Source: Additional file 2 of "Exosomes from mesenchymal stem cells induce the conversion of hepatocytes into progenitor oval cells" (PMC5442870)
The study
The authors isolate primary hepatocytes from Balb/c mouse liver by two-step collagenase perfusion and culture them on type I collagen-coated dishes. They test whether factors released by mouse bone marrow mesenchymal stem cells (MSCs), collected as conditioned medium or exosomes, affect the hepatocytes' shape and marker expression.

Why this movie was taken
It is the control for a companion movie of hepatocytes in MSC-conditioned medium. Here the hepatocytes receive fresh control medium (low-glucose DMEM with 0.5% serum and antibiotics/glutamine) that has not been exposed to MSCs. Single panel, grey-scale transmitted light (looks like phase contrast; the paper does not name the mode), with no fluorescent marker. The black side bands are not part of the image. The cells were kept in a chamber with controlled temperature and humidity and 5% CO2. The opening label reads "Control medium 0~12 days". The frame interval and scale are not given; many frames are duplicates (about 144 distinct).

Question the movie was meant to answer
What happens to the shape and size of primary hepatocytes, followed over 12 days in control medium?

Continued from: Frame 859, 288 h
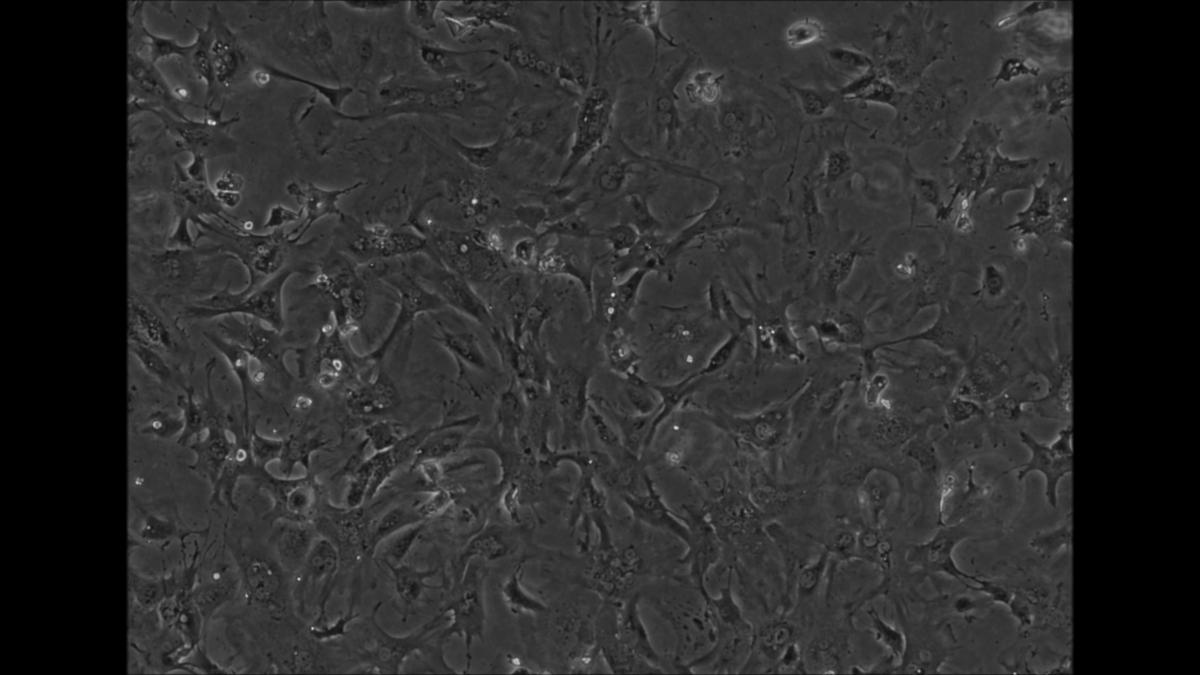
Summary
Primary hepatocytes bind collagen through integrins, spread using actin and pull on matrix and neighbours through actomyosin. Lacking the liver's signals, they probably dedifferentiate; this movie shows only shape. At 0 h they form compact, droplet-rich islands, which spread by 12 h. From about 24 h their edges draw into concave bays, and by 81 h many cells are star-shaped or spindle-like within an open network. Adhesions then fail and re-form locally: by 133 h many upper right cells have rounded or been lost, while connected lower central groups stay flat. Contraction is often reversible, but some rounded bodies never respread. The field jumps at about 67, 133, 203 and 276 h, probably at medium changes; the sudden losses at 133, 203 and 276 h coincide with these jumps. Very broad, thin cells are common at 191 h and dominate much of the field by 288 h, with spindles and stars among them. Bays reopen from about 252 h, so tension persists. One broad, flat cell in the lower centre very probably divides (126–133 h); other candidate pairs remain unproven.

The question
In control medium, the cells lose their compact polygonal shape within days (0 versus 81 h), becoming notched, branched and elongated. Routine hepatocyte culture is known to produce such elongated, fibroblast-like shapes (PMC5517567). Size then diverges: some cells shrink, round or detach (133 h), while many of those remaining become much broader and thinner (191 and 288 h). Compact epithelial form is neither maintained nor recovered. The movie answers the shape question clearly for this field, but size only partly: there is no scale, thin borders are hard to trace, and loss of small cells raises the apparent average. Without markers, the late flat cells could include non-parenchymal cells. The movie alone cannot show what MSC factors change.

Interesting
First, hepatocytes in the upper right fail earlier than the connected lower central groups (133–151 h). Smooth, apparently bare area differs little between them at 0 h (31% and 27%) but is 32% and 12% at 133 h. Neighbour contacts may share load or give survival signals, but most of the loss comes in one step with a probable medium change, so local shear could also explain it. Confidence is moderate for the difference and low for its cause. Varying seeding density, blocking E-cadherin, perfusing medium gently and imaging a caspase reporter would test it.

Second, rounding often reverses without daughters, as in the smooth oval cell (105–124 h) and the spindle near the right-hand gap (189–191 h). A taut column in the lower left also re-spreads (170–175 h). Cycles of contraction and adhesion could drive slow movement. Confidence is high for reversibility, low for mechanism. Live actin and nuclear labels with myosin or ROCK inhibition would help.

Third, prominent droplets become sparser as broad cells with large, clear nuclei appear (0 versus 288 h). This could mean lipid use, thinning, dedifferentiation or replacement by stromal cells. The probable division is of one such broad cell, and its two apparent nuclei favour a hepatocyte, since binucleate hepatocytes can yield two mononucleate daughters (PMC8534039). Confidence is moderate for the change and the division, low for cell identity. Hepatocyte lineage tracing, lipid dye, HNF4α, vimentin and DNA-content measurements would separate these.

